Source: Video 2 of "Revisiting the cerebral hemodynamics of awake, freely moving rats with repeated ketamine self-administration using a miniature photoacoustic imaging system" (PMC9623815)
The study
The authors use a head-mounted scanning photoacoustic (PA) system to monitor the superior sagittal sinus (SSS), a cortical vessel, at the bregma through a cranial window in awake rats given saline or ketamine. Some rats had previously self-administered ketamine; those here had not.

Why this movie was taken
It compares normal rats given saline (Group 1, left) or ketamine (Group 2, right; 10 mg/kg). Each 0.5 ml injection runs over 1 min, starting at the sixth minute. Excitation is at 800 nm, where blood is the main absorber; colour is PA amplitude (blue 0, dark red 1). A, H: maximum amplitude projections over time, arrow at injection. B–E, I–L: vessel cross-sections at different times. F, M: B-scan video with a small minute label. G, N: pixel number in the B-scan, used as an index of blood volume, against minutes. Scale bars 1 mm on cross-sections; A and H are labelled 1 cm and 1 min. The G and N axes can cover different times, and the minute label reads 1 min in both the first and last frames, so the clip may loop.

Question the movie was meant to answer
Does the PA signal of the vessel change over time around a saline or ketamine injection, and do the two groups differ?

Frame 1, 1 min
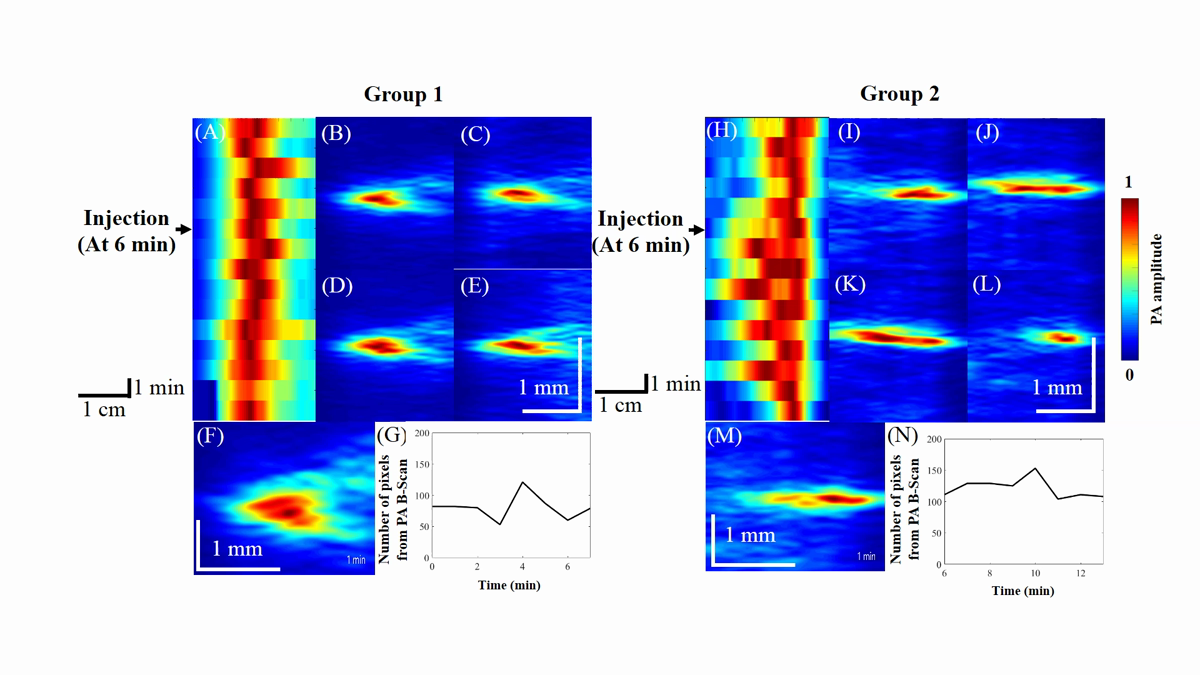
The superior sagittal sinus is a large midline vein in the dura that collects blood draining from the cortex. Its thin wall has little muscle, so the blood it holds depends largely on cortical inflow, venous pressure and intracranial pressure. Near 800 nm, oxy- and deoxyhemoglobin absorb almost equally, so the photoacoustic signal mainly follows total hemoglobin, not oxygenation. Ketamine blocks NMDA receptors and raises sympathetic drive; in other work it often increases cerebral blood flow. The experiment asks whether ketamine changes the sinus's blood content beyond anything caused by a saline injection.

By the minute label, both rats are at pre-injection baseline, with blood concentrated in a compact sinus profile in the saline rat and a flatter one in the ketamine rat. That difference precedes treatment and may reflect anatomy or probe alignment. The saline rat's pixel index dips to about 50 and peaks near 120 before minute 6, so the awake baseline already fluctuates, through vascular activity or movement. The summary map previews a mostly post-injection, temporary broadening of the ketamine rat's signal, while the saline rat's strongest band stays narrower. The ketamine trace covers minutes 6–13, peaking near 150 at 10, so the two traces cannot be compared minute by minute here.

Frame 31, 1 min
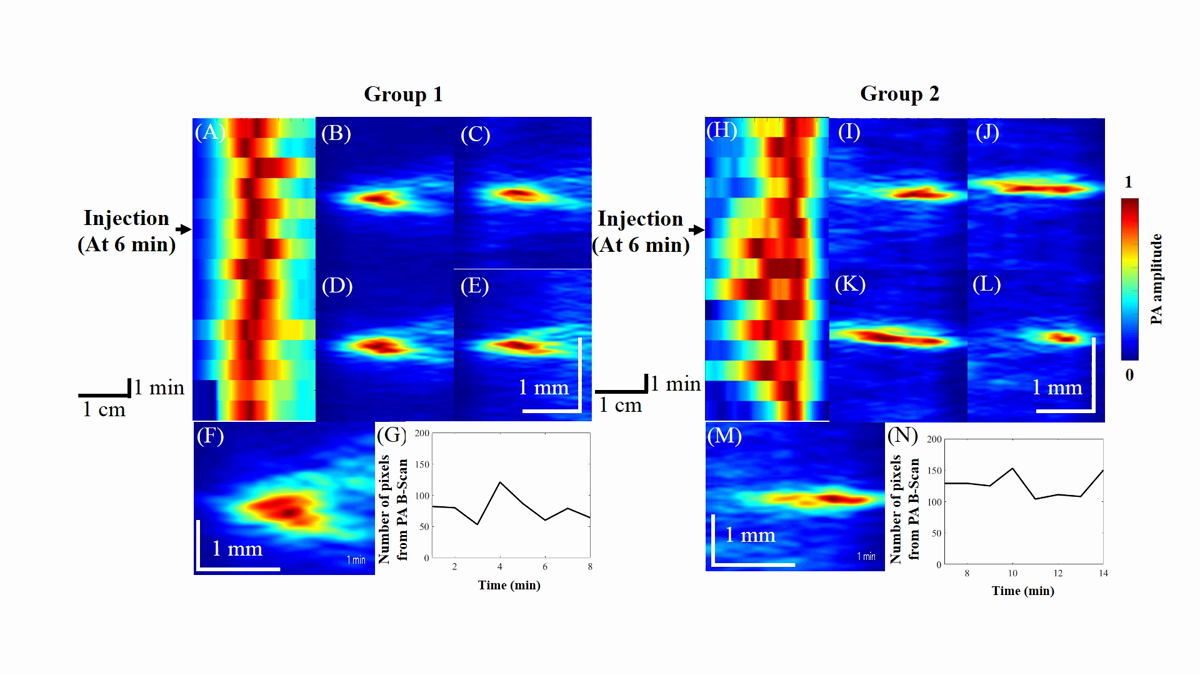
Over the added minute of each plotted record, the saline rat's sinus shows no clear volume load, while the ketamine rat's index climbs again. The saline index slips from about 80 at minute 7 to 65 at minute 8, inside its own pre-injection range. A 0.5 ml infusion is small beside a rat's total blood volume, and compliant systemic veins probably absorb it.

In the ketamine rat, the index rises from about 108 at minute 13 to 150 at minute 14, nearly matching its minute-10 peak. That weakens my earlier "temporary" reading: the signal may wax and wane. Ketamine-driven changes in cortical inflow, arterial pressure or breathing could produce such surges, but so could head movement. The rise is one point, and the map's last rows look narrow, so it is not firm evidence of sinus distension.

The live cross-sections stay essentially unchanged at the 1 min label, so they show no response.

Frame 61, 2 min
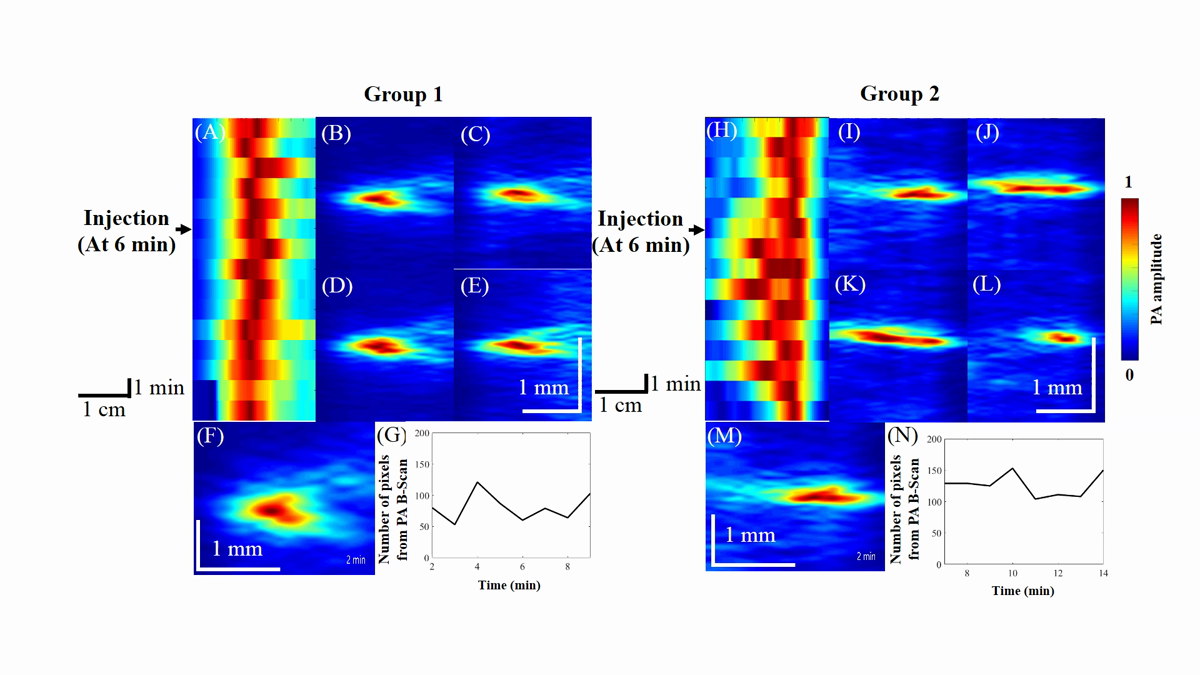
Both awake rats' sinus signals change shape between baseline minutes 1 and 2, before either injection, so neither saline nor ketamine can be the cause. The saline rat's strongest hemoglobin signal contracts into a more compact core, yet its plotted index for those minutes stays near 80. The ketamine rat's core becomes thicker but shorter, its half-maximum length falling from about 1.4 to 1.2 mm, so the sinus signal is redistributed rather than simply filled in. Each profile changes in one step and then holds, so its speed is unknown. Shifting cortical inflow, breathing-related venous pressure or slight movement of the scan plane could each explain this.

Later in the saline rat's record, the index climbs from about 65 at minute 8 to just over 100 at minute 9, still below its pre-injection peak near 120. That tempers my earlier no-load reading: saline can be followed by a rise, though probably a spontaneous fluctuation. It nearly matches the ketamine rat's minute 13–14 rise, so that surge alone is weak evidence for a drug effect. The ketamine trace gains no later minute.

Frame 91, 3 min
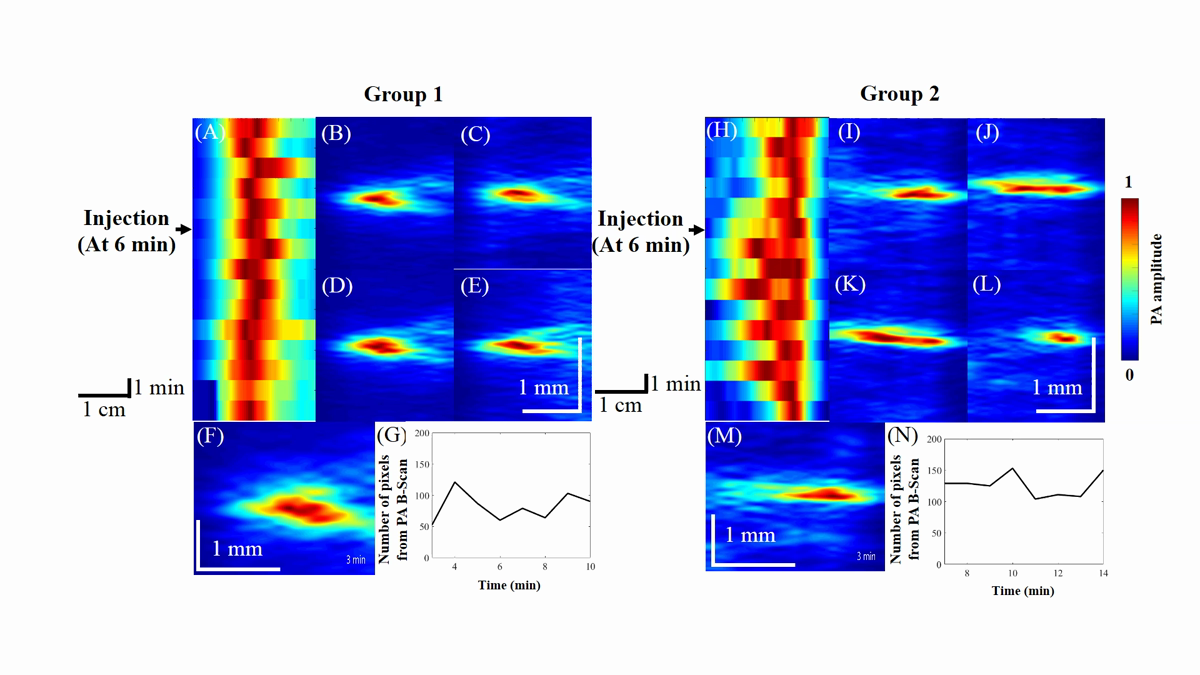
Still before either injection, the saline rat's sinus signal spreads into a wider, slanted profile between minutes 2 and 3, while the ketamine rat's core thins slightly and keeps its position. Neither change can be a drug response. The saline widening could reflect more venous blood, but its plotted index falls over those minutes from about 80 to 52. The index and the apparent vessel width therefore need not agree, so a shifted scan plane or an amplitude threshold in the pixel count is at least as likely as real filling.

The saline index slips from about 103 at minute 9 to 90 at minute 10, suggesting another passing fluctuation. The records now overlap through minute 10, so a limited comparison is possible: the ketamine rat reads higher at each minute, but from minute 6 to 10 it climbs about 110 to 153, against 60 to 90 after saline. These gains are proportionally similar, so the higher level alone does not show a ketamine effect. The ketamine trace ends at minute 14, as before.

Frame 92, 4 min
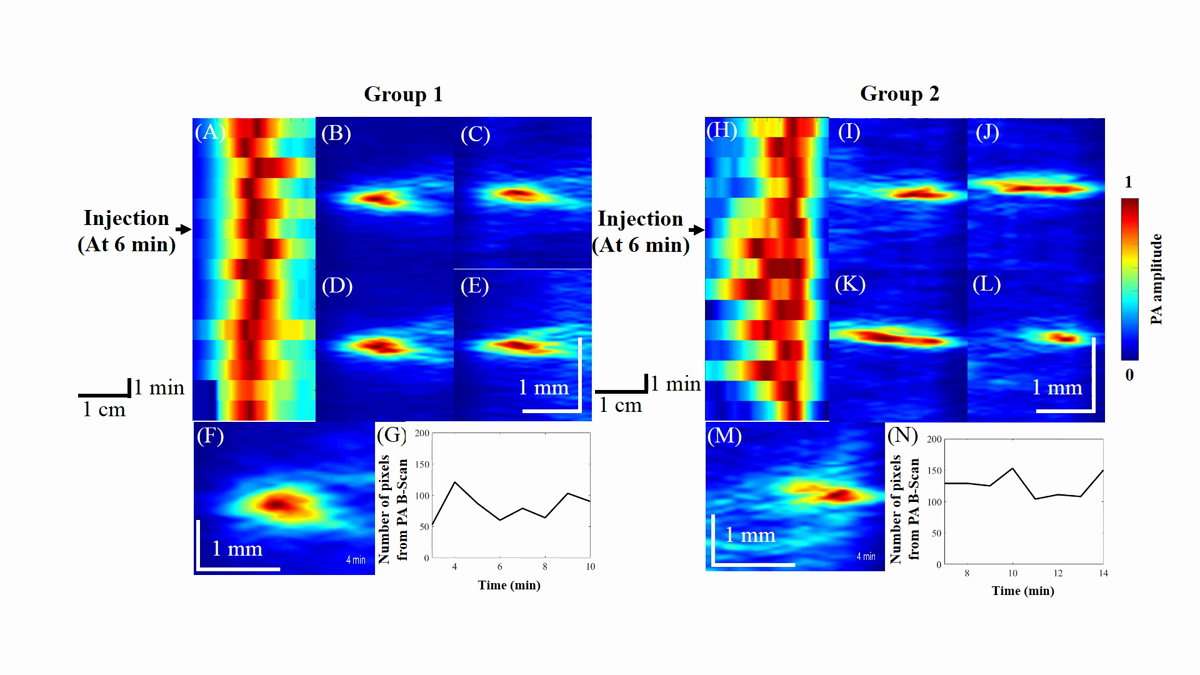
Both rats' sinus signals reorganise again between minutes 3 and 4, still before injection, so this is awake baseline variability rather than a drug response. In the saline rat, the slanted hemoglobin profile becomes a rounder, more compact core, yet its plotted index more than doubles, from about 52 to 120. With the opposite mismatch over minutes 2 to 3, this weakens the index as a simple readout of sinus blood volume; thresholding, or timing that differs between video and plot, may contribute.

In the ketamine rat, the long, flat core shortens into a strong spot with a weaker shoulder beside it, and faint signal spreads above and below. A tilted scan plane or nearby dural and cortical veins entering view could cause this. If each scan is scaled to its own maximum, a weaker sinus peak would also make the surroundings look brighter. The ketamine plot starts near minute 7, so it cannot test this change. Neither trace adds a post-injection point.

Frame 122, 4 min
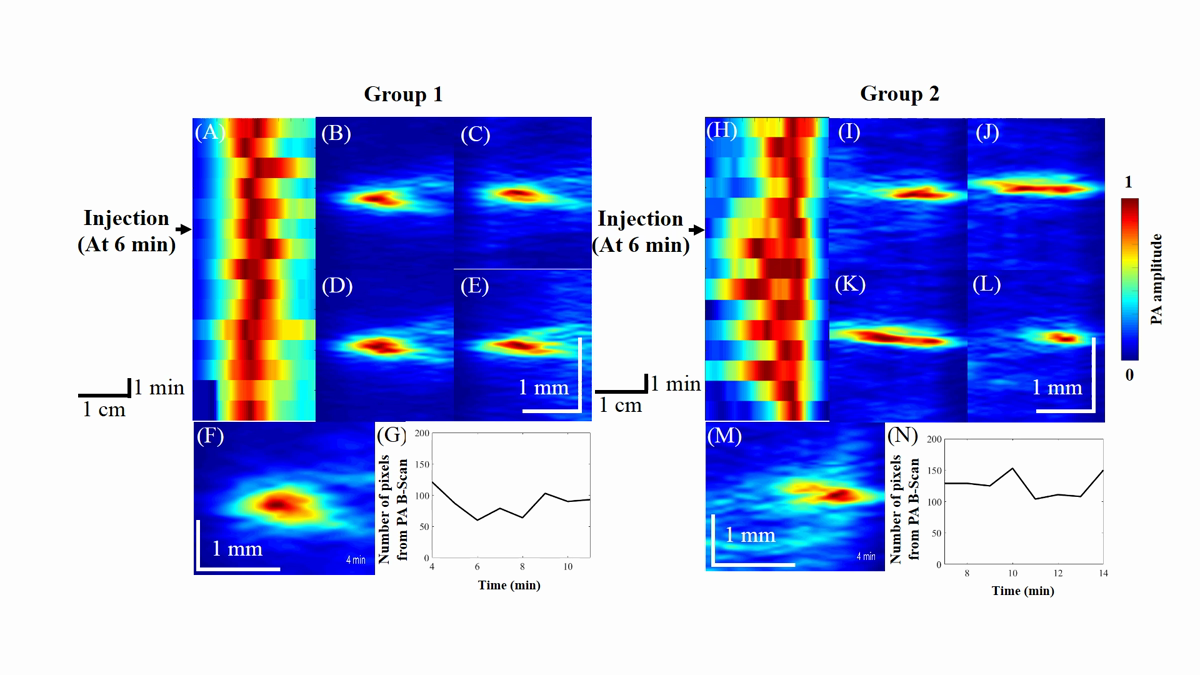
The added minute shows the saline rat's index holding steady, from about 90 at minute 10 to 93 at minute 11, so this rat's venous blood signal levels off after its minute-9 rise. It stays below the pre-injection peak near 120, consistent with ordinary awake variation rather than volume loading.

Over the same minute, the ketamine rat's index falls from about 153 to 104, nearly closing the gap between the animals. If the minute-10 peak reflects a real surge in cortical inflow or venous pressure, it was brief. Compliant veins could drain that quickly, but movement would look the same. Relative to minute 6, the saline rat is now up by about half and the ketamine rat slightly down, though minute 6 was a saline low point. A sustained ketamine-specific rise is therefore not supported through minute 11.

Both live sinus profiles hold unchanged at the pre-injection 4 min label, so they add no evidence.

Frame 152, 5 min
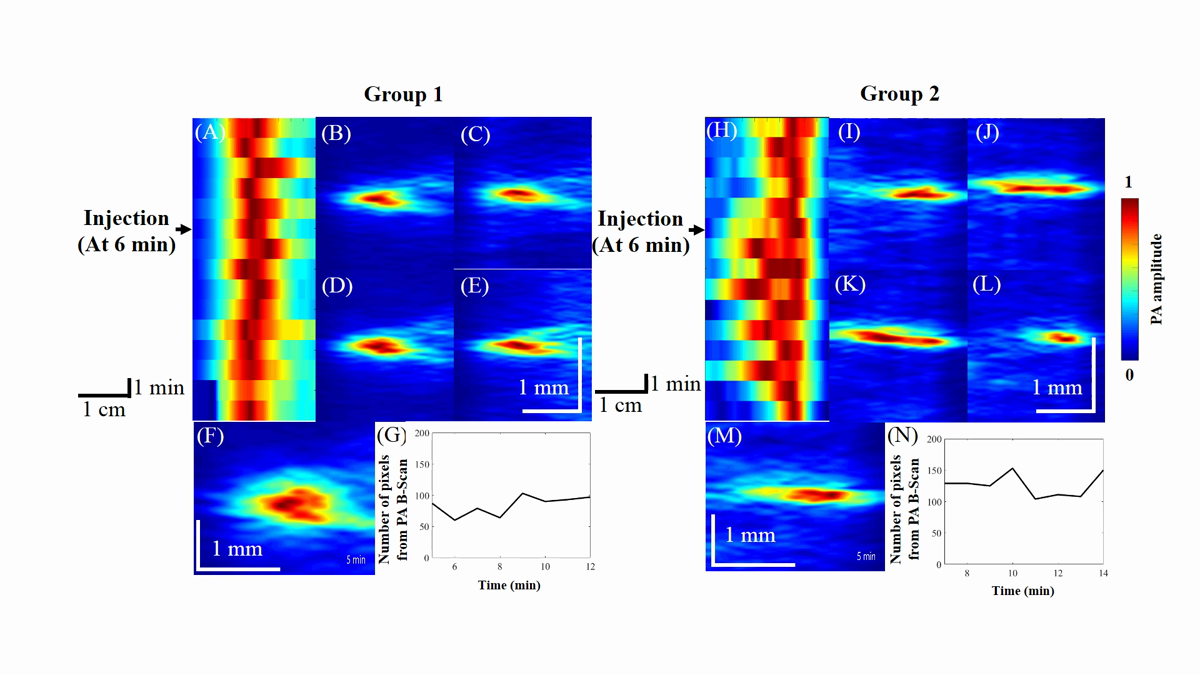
Both awake rats' sinus signals reshape once more at minute 5, the last before injection, so the reference for judging either treatment is itself unstable. In the ketamine rat, hemoglobin signal returns to one long, flat band, about 1.4 mm at half-maximum, and the faint signal around it partly fades. So quick a recovery of the band makes lasting congestion of neighbouring veins unlikely at minute 4. A brief tilt of the scan plane, or per-scan scaling of a weaker sinus peak, fits better, though a short change in venous pressure remains possible.

In the saline rat, the strong core broadens and becomes irregular while the plotted index falls from about 120 to 87. This is another mismatch between apparent filling and pixel count; a timing offset between video and plot could contribute.

After saline, the index edges from about 93 to 97 at minute 12, near the ketamine rat's 111. The rats therefore remain close at that minute, without a clear sustained ketamine-specific difference.

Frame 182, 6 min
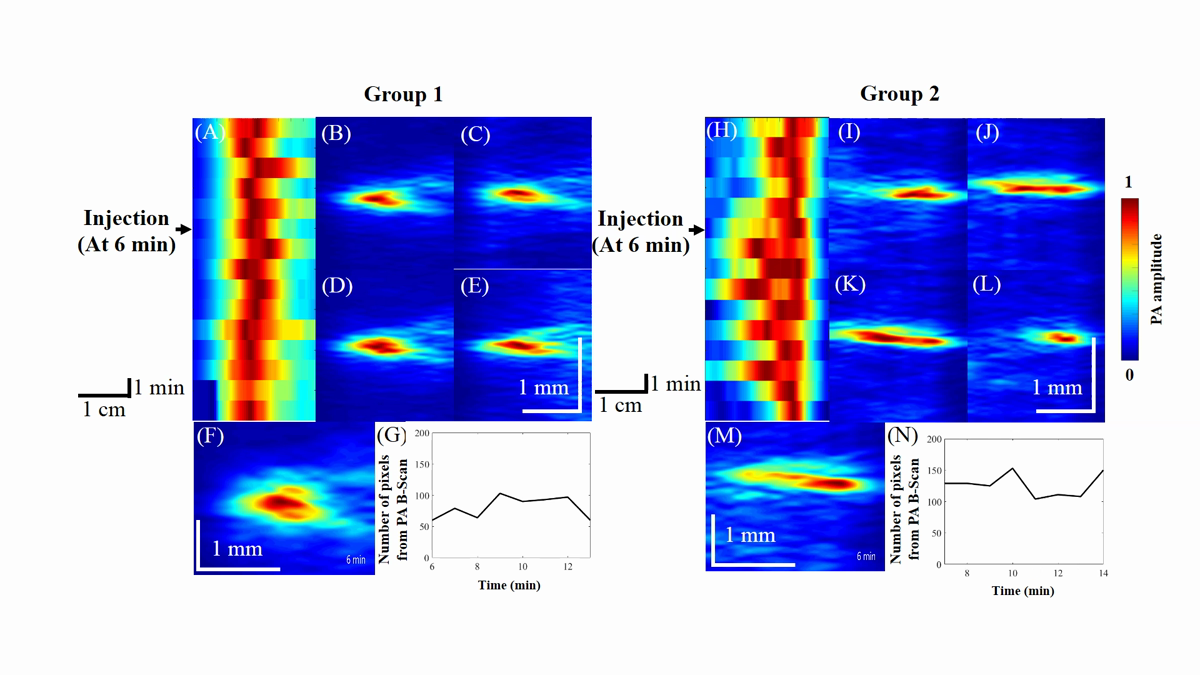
Both rats reach the injection minute, and the ketamine rat's sinus changes most: its whole profile moves about 0.25 mm along the depth axis, probably toward the probe, while its flat band becomes longer and slanted, with a strong core at one end and a broad, weaker arm. Infusion is only beginning, so little or no ketamine may have reached the brain. Extra blood in the sinus or a tributary vein could lengthen the signal, and swelling could push the sinus outward, but a joint shift and tilt better fits the head or probe moving, perhaps with handling at injection. The sinus is therefore no longer sampled in its baseline position, so its width before and after injection is hard to compare. The index near 110 at minute 6 rises to about 130 at minute 7, compatible with early drug-driven inflow but not proof of it.

The saline rat's hemoglobin signal contracts to a compact core as its index falls from about 87 to 60; this time profile and count agree.

Later, the saline index drops from about 97 at minute 12 to 60 at minute 13, its injection-minute level. The ketamine rat's 108 at minute 13 is also near its starting value, so neither shows a sustained gain by then, although the ketamine index rebounds at minute 14.

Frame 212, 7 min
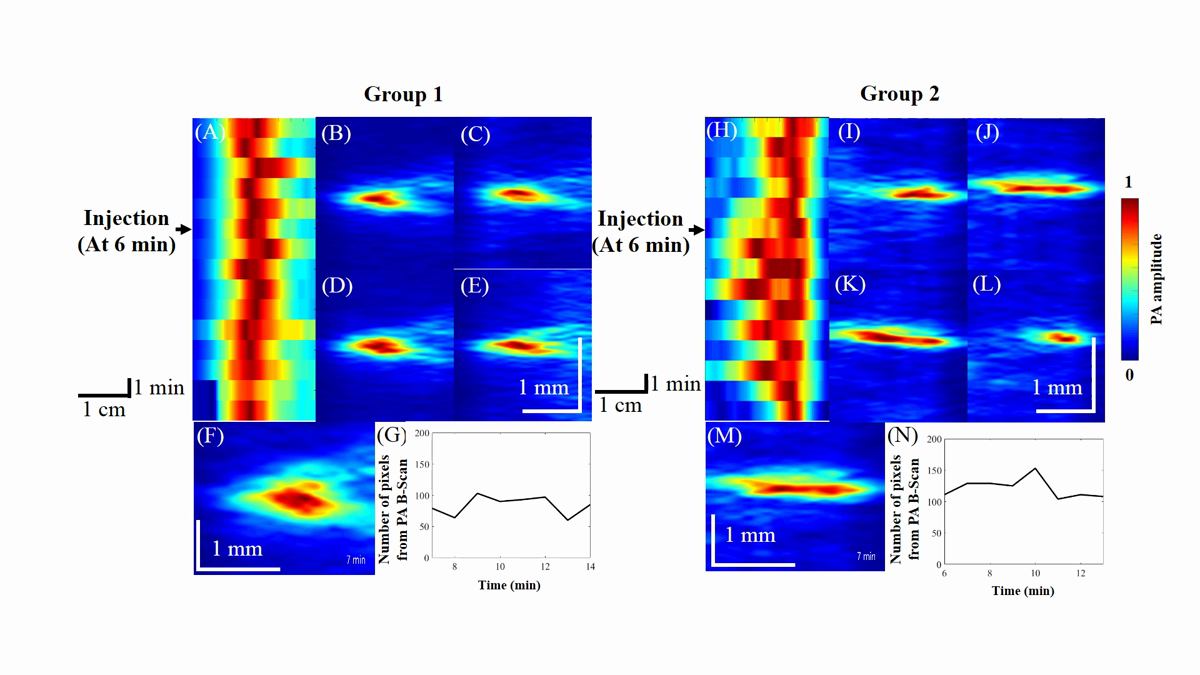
Both rats' sinus signals fill out in the first minute after injection starts, so the change is not specific to ketamine. In the ketamine rat, the slanted band levels out and its strong hemoglobin core lengthens along the vessel, while the index rises from about 110 to 129. In the saline rat, the compact core broadens as the index goes from about 60 to 79. Profile and count agree in both animals, which keeps a real gain in venous blood possible. Handling, arousal or the infused volume could cause a shared rise. However, both sinuses also shift by about 0.1 mm in depth, in opposite directions, and baseline swings were as large, so movement is at least as likely. This weakens the case for early drug-driven inflow.

The saline record now reaches minute 14, where its index rebounds from about 60 to 85 as the ketamine rat's climbs from 108 to 150. Both end roughly 40% above minute 6, so the late ketamine surge is not clearly a drug effect either.

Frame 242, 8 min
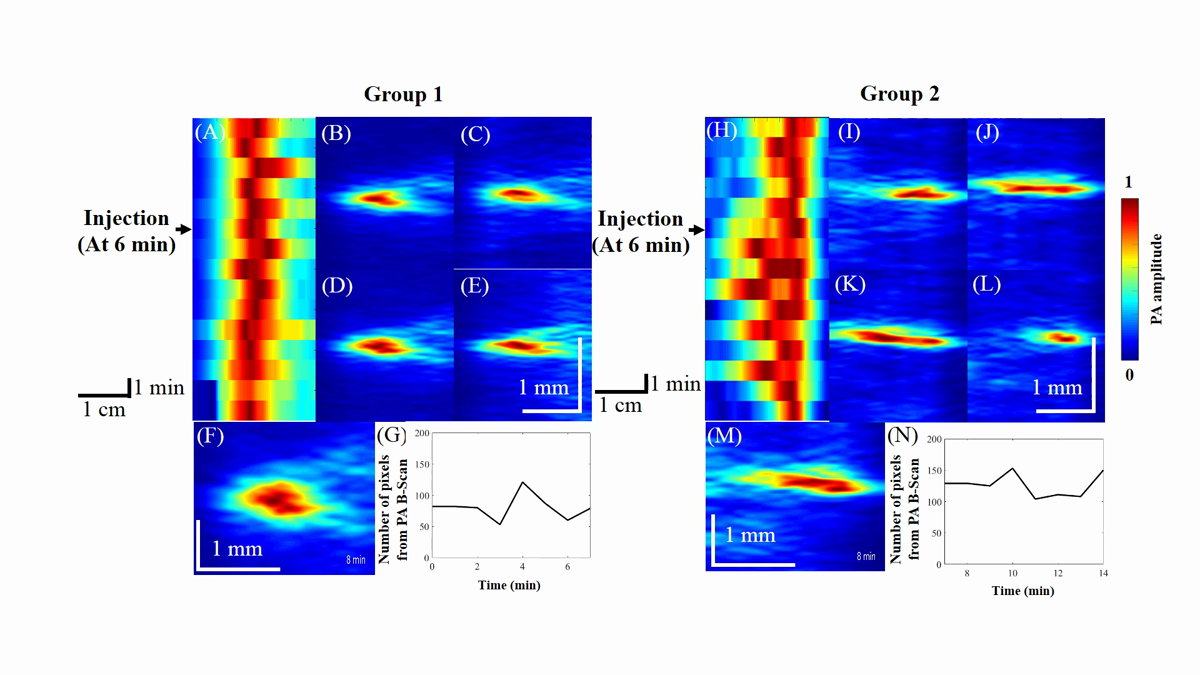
Two minutes after injection began, the ketamine rat's sinus holds its small gain in blood index while the saline rat loses most of its own, the first hint of divergence. The one-minute infusion should be over. Given intravenously to other awake rats, 10 mg/kg ketamine raised cortical blood volume rapidly, peaking at 3–5 min (PMC10828511), so a flow response is plausible if the route here is similar. Yet the ketamine index merely stays near 129, and the saline index falls from about 79 to 65, within its baseline range.

The ketamine profile does not support simple filling. Its hemoglobin core shortens and tilts toward one end, and faint signal returns around it, as at pre-injection minute 4, so a shifted scan plane or per-scan scaling may explain it. The saline rat's core becomes rounder, and the half-maximum width of its signal narrows from about 1.3 to 1.1 mm, in the same direction as its falling count. A small loss of venous blood could do this, but so could the scan plane settling back. The plots add no later points.

